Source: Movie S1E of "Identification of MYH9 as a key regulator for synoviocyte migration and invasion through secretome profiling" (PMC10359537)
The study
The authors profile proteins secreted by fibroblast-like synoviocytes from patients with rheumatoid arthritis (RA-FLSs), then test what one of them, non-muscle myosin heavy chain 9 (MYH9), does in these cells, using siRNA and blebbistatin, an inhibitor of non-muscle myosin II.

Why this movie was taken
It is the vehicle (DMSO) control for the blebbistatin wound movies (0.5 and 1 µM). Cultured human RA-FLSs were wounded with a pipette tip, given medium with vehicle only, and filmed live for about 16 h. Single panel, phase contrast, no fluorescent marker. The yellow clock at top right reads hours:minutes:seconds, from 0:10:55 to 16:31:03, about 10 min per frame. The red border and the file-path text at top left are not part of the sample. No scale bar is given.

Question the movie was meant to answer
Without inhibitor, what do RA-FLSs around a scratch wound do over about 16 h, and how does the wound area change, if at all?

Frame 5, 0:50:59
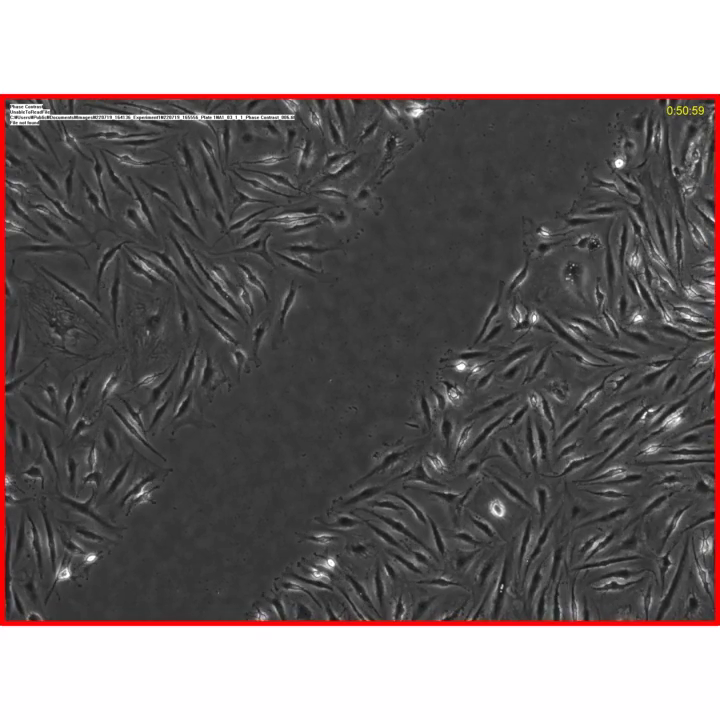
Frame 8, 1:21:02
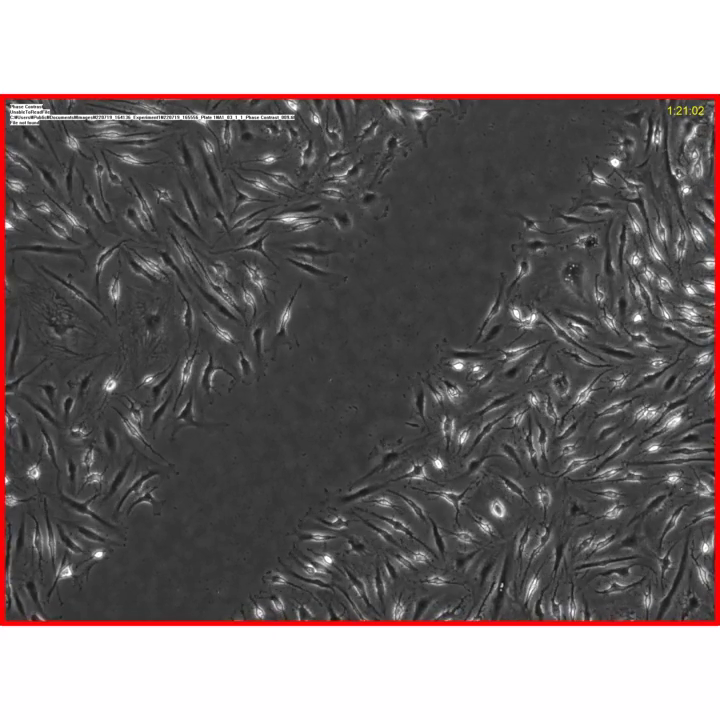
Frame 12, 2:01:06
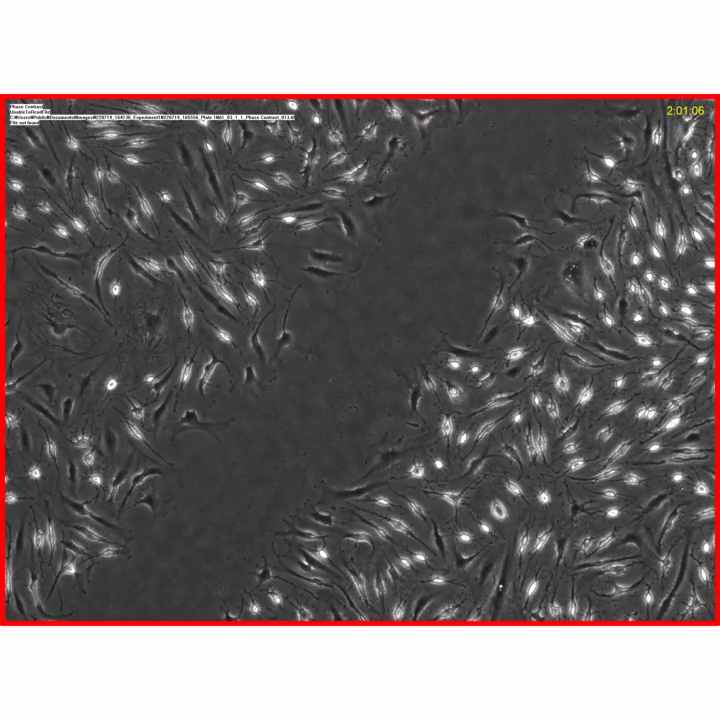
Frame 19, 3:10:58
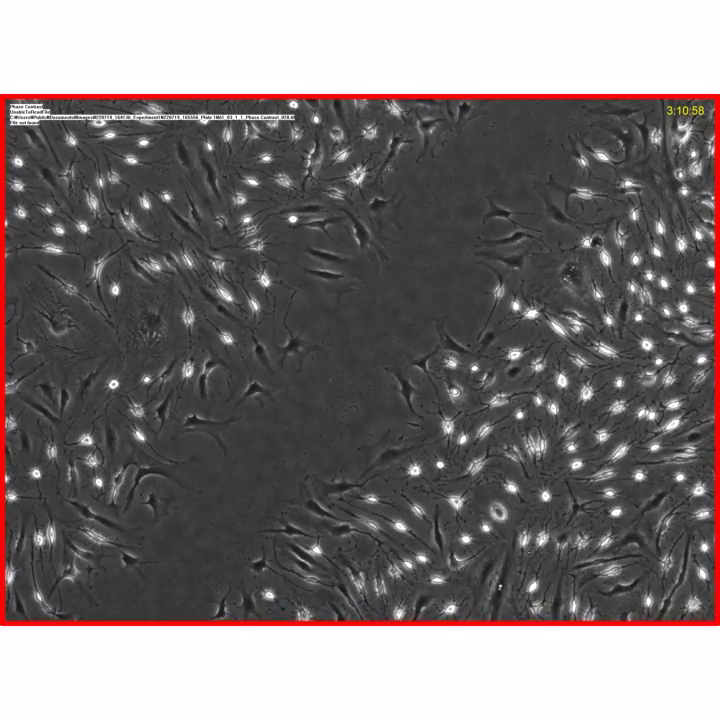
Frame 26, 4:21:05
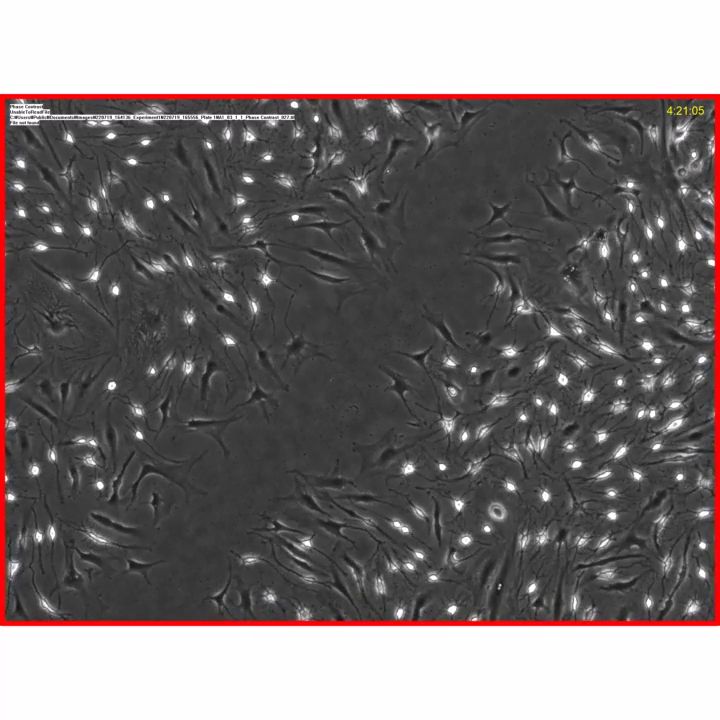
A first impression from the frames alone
A reversible retraction wave largely spares fibroblasts with free substrate beside them. From about 0:51 most interior cells draw up into phase-bright bodies on thin branched processes. Many edge cells stay dark and flat and advance, and the wound narrows fastest during this same period. Recovery appears first near the wound, then deep inside. Retraction and migration are therefore opposite responses in one well, sorted by position. Inference: crowding, access to free substrate, or a local pericellular signal sets the threshold of a shared stress. The early closure rate may therefore reflect a transient stressed state rather than resting motility. The cause is unknown.

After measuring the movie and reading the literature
Joint cells transiently shrink, less at wound front
In one filming session, most joint-lining fibroblasts away from a scratch drew up into bright, branched bodies for several hours and mostly flattened again, while cells at and in the scratch did so about half to 70% as often, and the same event occurred in both drug-treated wells filmed alongside.

What cannot be settled comes first. The deposited movies contain no unwounded well, no well without possible DMSO, no stain and no control of light or medium, so the trigger and mechanism are untested. I tracked no single cells.

What is seen is a large, mostly reversible change of shape. In the vehicle well bright bodies go from 21 of 266 counted cells at the first frame to 192 of 279 at 3:11 and 110 of 304 at 8:21. The bodies draw in and leave branched processes while neighbouring flat cells stay sharp, with little drift. It is not a focus shift.

Position matters, but partly. At 3:11, 32 of 77 front cells are bright against 131 of 163 interior cells. Gap cells are spared (5/33), margin cells much less (27/44). Onset is nearly simultaneous, recovery is earlier within about 60 px of the wound and not later beyond that.

Both blebbistatin wells of the same run show the same event and contrast: 48/77 against 145/165, and 42/70 against 107/118. Three siRNA movies show no comparable early rise, though one brightens modestly at about 6 h and their treatment, density and contrast differ. A shared trigger near the start of filming is likely, about 70%; which one is unknown.

On crowding the evidence is mixed. Distance to the wound survives adjustment for density in all three wells, yet density is the larger term in the vehicle well, and inside the interior distance predicts almost nothing. Interior density or free space gives weak correlations at some frames in each well and none at others. Density, injury and migration are confounded at the edge, so I hold front position as a separate factor at only 55%.

Closure is fastest in the first 3 h, but is already 10.5 %/h in the first hour, before most cells retract. That early closure reflects a stressed state is a fair caution, not shown.

The paper plots closure (Fig. 7D) and pictures bright bodies without comment (Fig. S4B). Rounding with branched processes is known after cAMP elevation, and fast early closure in some lines is known. What is left as new is the front-interior sorting in three wells of one run. Unwounded and barrier-gap wells, equilibrated medium, no DMSO and less light would decide it.

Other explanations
1) Focus or exposure drift: against, adjacent flat cells sharp, little drift; 2%.
2) Mitotic rounding: against, 192 of 279 counted cells bright at once for hours with branched processes; later divisions add some bright cells; 3% as main cause.
3) Local density or free space alone: for, larger term than distance in the vehicle well; interior density rho 0.26 at frame 19; interior free area negative at frame 12 in vehicle (-0.23) and 0.5 uM (-0.17, p 0.025); 1 uM interior density 0.17 (p 0.03) at frame 38. Against, interior density 0.06 and 0.04 and free area -0.02 and 0.02 in the drug wells at frame 19; distance survives adjustment. About 25% as sole sorter.
4) Selection (flat cells are those able to enter the gap): explains part of 5/33 and of the earlier recovery near the wound; pooling gap and margin reduces it. Contributor 30%, whole 10%.
5) Scratch-injured edge cells out of phase: edge cells already bright at frame 1 (10/49); not excluded, 15%.
6) cAMP/PKA or low RhoA signalling as molecular route: fits the shape, no marker; cannot tell.
7) DMSO as trigger: no well without it is shown; cannot tell.

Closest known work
PMC3510439 (opened) is nearest for the shape: forskolin makes LNCaP prostate cancer cells round up and extend branched processes within 1 h via PKA and RhoA inactivation. Differs: other cell type, defined agonist, sustained at least 24 h, no wound.
PMC7991799 (opened) is nearest for the assay: 10-min scratch movies; human skin fibroblasts close at near-constant rate, other lines start fast and slow down, 5-11 h advised for measurement. Passages read describe no interior retraction.
PMC10359537 (source, opened): closure plotted; bright bodies pictured, not discussed in passages found.
PMC6254681 (abstract only): serum starvation sensitises synovial fibroblasts to drug-induced death; not a reversible shape change.
From memory, untested: stellate synoviocytes after prostaglandin or cAMP. Left as new: only the front-interior sorting of a reversible retraction in these three wells; nine searches did not return it.

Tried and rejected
Focus, exposure and repeated frames as cause. A spatially travelling onset: nearly simultaneous outside the gap. Denser or more retracted areas recovering last: not general; in vehicle the right interior peaks higher but half-falls earlier than the left (frame 37 against 51), in the 0.5 uM well the order is reversed (51 against 45). Largest-component wound area: fragments and jumps, replaced by refilled fraction. Drifting fibre in the 1 uM movie: masked. Wave causing fast closure: 10.5 %/h already in hour 0-1. siRNA closure is not front-loaded but serum, cytokine, transfection and density differ; their contrast differs too, so bright thresholds are only roughly comparable. S1A falls 37 to 4 by frame 19, then rises modestly to 24 at frame 38; S1B stays high but falls 74 to 44 by frame 26 and ends at 95; S1D 23 to 6 by frame 26. Not run: single-cell tracking, hand-scored validation.

